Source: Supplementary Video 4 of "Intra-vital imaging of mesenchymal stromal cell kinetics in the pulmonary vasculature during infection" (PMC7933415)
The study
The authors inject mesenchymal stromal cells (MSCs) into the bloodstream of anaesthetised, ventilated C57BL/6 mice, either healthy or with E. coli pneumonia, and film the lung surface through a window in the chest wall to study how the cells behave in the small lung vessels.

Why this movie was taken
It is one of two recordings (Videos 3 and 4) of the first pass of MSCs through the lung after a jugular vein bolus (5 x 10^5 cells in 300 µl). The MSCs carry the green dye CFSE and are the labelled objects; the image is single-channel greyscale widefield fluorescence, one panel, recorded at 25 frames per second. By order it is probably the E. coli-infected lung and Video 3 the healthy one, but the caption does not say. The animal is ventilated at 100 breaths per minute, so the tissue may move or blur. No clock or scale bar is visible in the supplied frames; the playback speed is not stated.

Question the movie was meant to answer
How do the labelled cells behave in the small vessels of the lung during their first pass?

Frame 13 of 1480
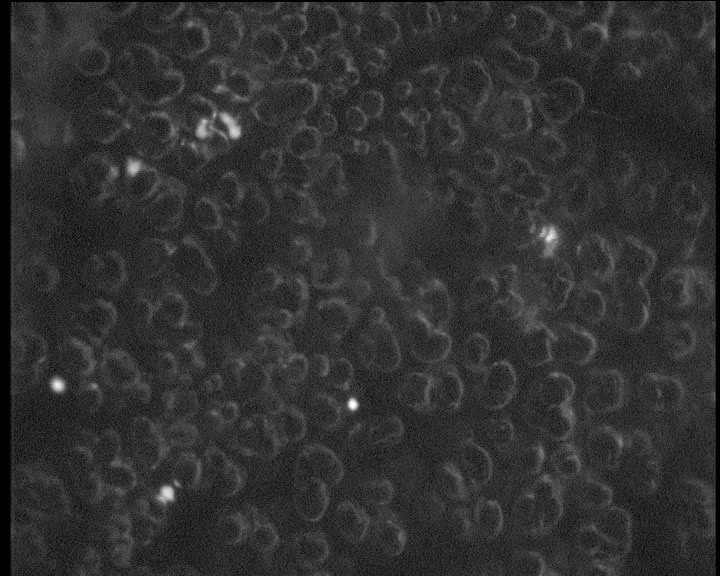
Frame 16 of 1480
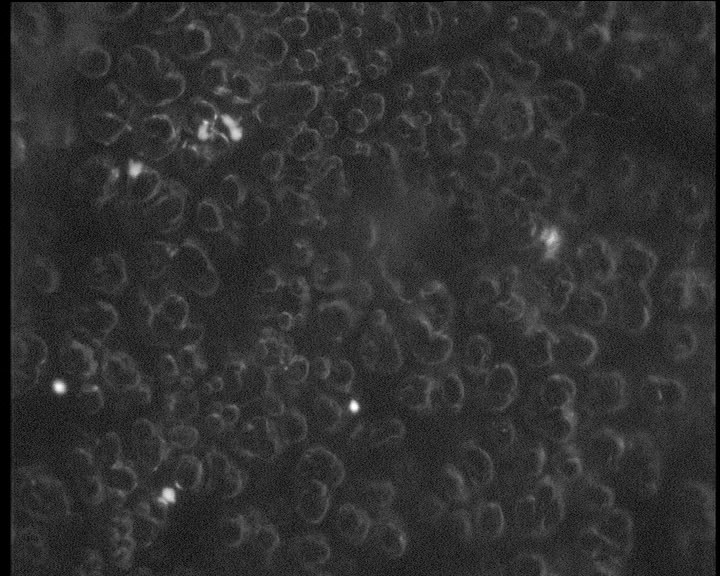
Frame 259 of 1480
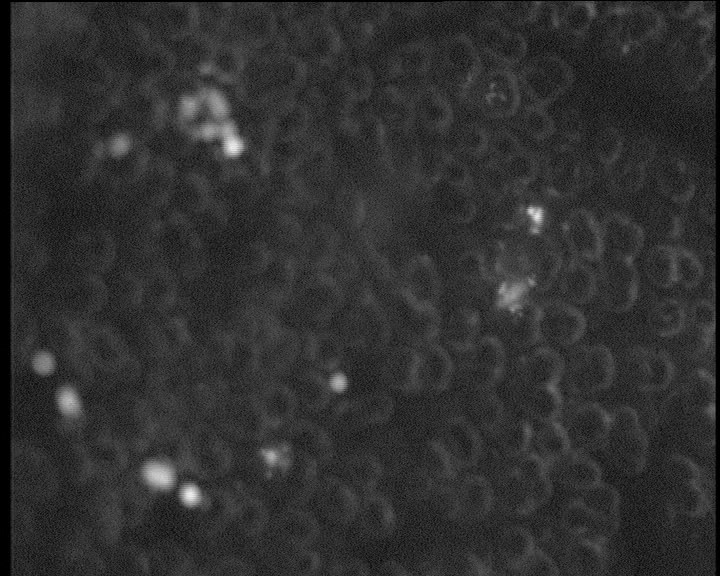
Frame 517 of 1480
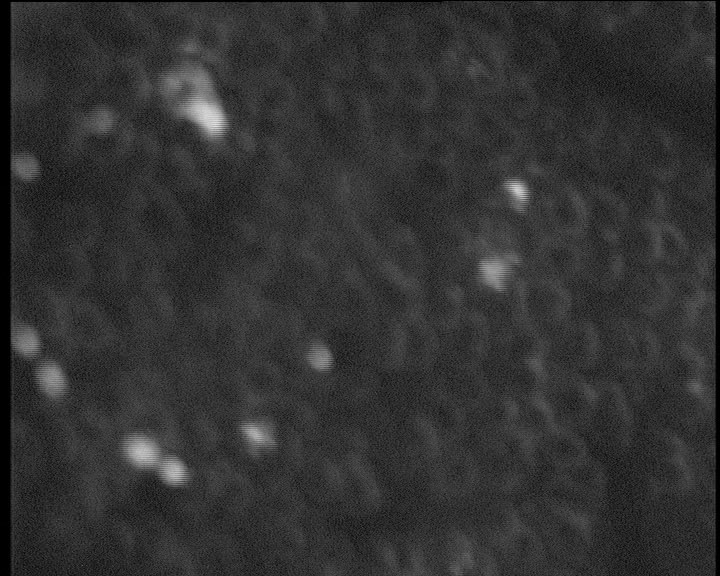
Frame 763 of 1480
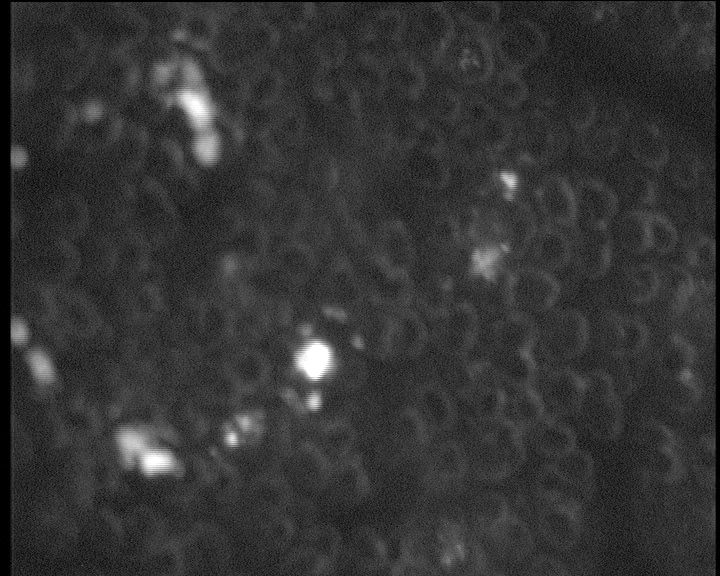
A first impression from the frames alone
New MSCs mostly stop beside MSCs already lodged, across the whole field and not only in the upper-left chain. Seen: by frame 170 the far-left, lower-left and right-hand single cells each have a partner and the upper-left pair has become a row. The central dim cell gains a lower neighbour near 544 and bright partners by 677. Five of the six starting sites therefore became groups, and only a few arrivals took fresh positions (the mottled body, one at the far-left margin, and a faint spot near 619). Inference: either each lodged cell sits at the end of a much-used arteriole, or a lodged cell narrows the vessel and catches the next. Sticky contact between MSCs is a third option. If a lodged cell had fully blocked its branch, later cells should have been diverted, so repeated stopping at the same place suggests that some flow persists or that the queue builds back into the feeding vessel.

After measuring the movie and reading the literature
Injected stem cells stop beside stuck ones
In one field of one living mouse lung, 10 of 14 newly arriving injected stem cells stopped close to cells already stuck there, and at one site three arrivals came along the same path, but the vessels were not visible enough to tell whether shared plumbing, narrowing or stickiness is the cause.

The test that would decide this claim could not be run. It needs the vessel tree, and no plasma dye marks this field. The nearest substitute, one arrival per destination compared with random placement in the left of the field, was not significant (p=0.13).

What is seen is narrower. After removing breathing motion and drift, sixteen candidate arrivals were found. Two lack any rise in light at their site and are dropped. Of the remaining fourteen, ten stopped within 45 pixels of a lodged body. For the original sixteen it was twelve, against 3.4 expected from uniform scattering (not rerun for fourteen). Repeats at one site are not independent: counting each destination once leaves three of seven (p=0.035). Four of six starting sites gained close partners, not five. The right-hand cell's 'partner' is 90 pixels away and was also listed as a fresh site, and the dim cell gained nobody.

Three moving cells followed nearly the same path below the upper-left group, at frames 73-76, 316 and 562-568, each joining the same end of the row, and bodies in the row later moved forward. This was shown at one of four grouped sites. A brief spot was seen twice, at frames 220 and 295, at nearly one place without a lodged cell. Both fit shared vessel routes, which I think the likeliest cause, at about 55 per cent. That is inference. Narrowing by the first cell fits equally well within a row. Clumping is not excluded: one bright two-lobed body arrived whole at the centre, though far-left and lower-left partners first stopped about 40 pixels away. Alveoli split deep cells into glints, and far-left light later fell, so counts within groups are uncertain.

There is no replicate. Video 3 shows the same lung: its alveoli match Video 4 at correlation 0.86, against 0.14 for another field. The two files therefore do not look like a healthy and infected pair.

The paper already says that MSCs lodge by size at junctions while flow continues around obstructed vessels, and Fig 5A shows rows at 0 h. Aggregates of injected stem cells in lung microvessels are known from rat histology (PMC12121274). What remains new is the order of arrivals in one field of one animal: an expected kind of queueing, seen live, with its cause untested.

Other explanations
1. A lodged cell narrows the vessel and catches the next (about 20%, may act together with the best explanation). For: the upper-left row grows backwards. Against: does not account for the brief lower-right spot. Not separable here.

2. Sticky MSC-MSC contact or clumps in the bolus (about 20%). For: a very bright two-lobed body appears whole at the centre between f643 and f646, flux up by roughly 100 from 49 to 146 by f688 (partly saturated) against about 40-50 for the right cell; activated MSCs tended to aggregate in the flow chamber (Supplemental Figure 2 text). Against: far-left and lower-left partners first stop about 40 px from the lodged cell, apparently not touching.

3. Optical or counting artefact (under 5% for the whole effect, but it inflates counts). Alveoli split one deep cell into glints, focus drifts, and two of my own 16 steps proved unsupported. Against: new separate discs appear in defocused frames.

4. Chance placement. Excluded for independent uniform placement only; not excluded for the choice of destinations within the left part of the field.

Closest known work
PMC7933415 (source, opened): same movie; arrest by size at junctions, rows of cells visible in Fig 5A. Left as new: the order of arrivals, 10 of 14 close to a lodged cell in this one field, and three arrivals by one route at one site.
PMC12121274 (opened at passages): nearest other paper opened; emboli of cell aggregates in rat lung microvessels one day after a second stem cell dose. Same: injected stem cells grouped in lung microvessels. Differs: fixed tissue, injured lung, repeated doses, no arrival order.
PMC11606219 (not opened, listing only): MSC size and adhesion against whole-body distribution by PET.
PMC3845399 (not opened, listing only): starch microspheres embolising liver tumour tissue under intravital microscopy.
Earlier intravital work on MSC plugging of precapillary vessels is recalled from memory only. Five searches listed no arrival-order study of MSCs in lung vessels; absence from this search is not proof.

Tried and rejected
Unsupported registration option (redone). First Video 3 to Video 4 match returned nothing (redone with positive and negative controls). Low-threshold detection gave many false steps from focus change; threshold raised and reverse test run. Two of 16 candidate arrivals (f400, f747) dropped on review for lack of a flux rise. Apparent transit at f169 dropped as ambiguous. Transients after f960 come from stage motion. No test against vessel endpoints was possible. No later kept frame was identical to its predecessor. Frames after about 1005 pan to new fields and were not used. An earlier draft of this report misquoted two lower-left flux values; corrected here from a check.

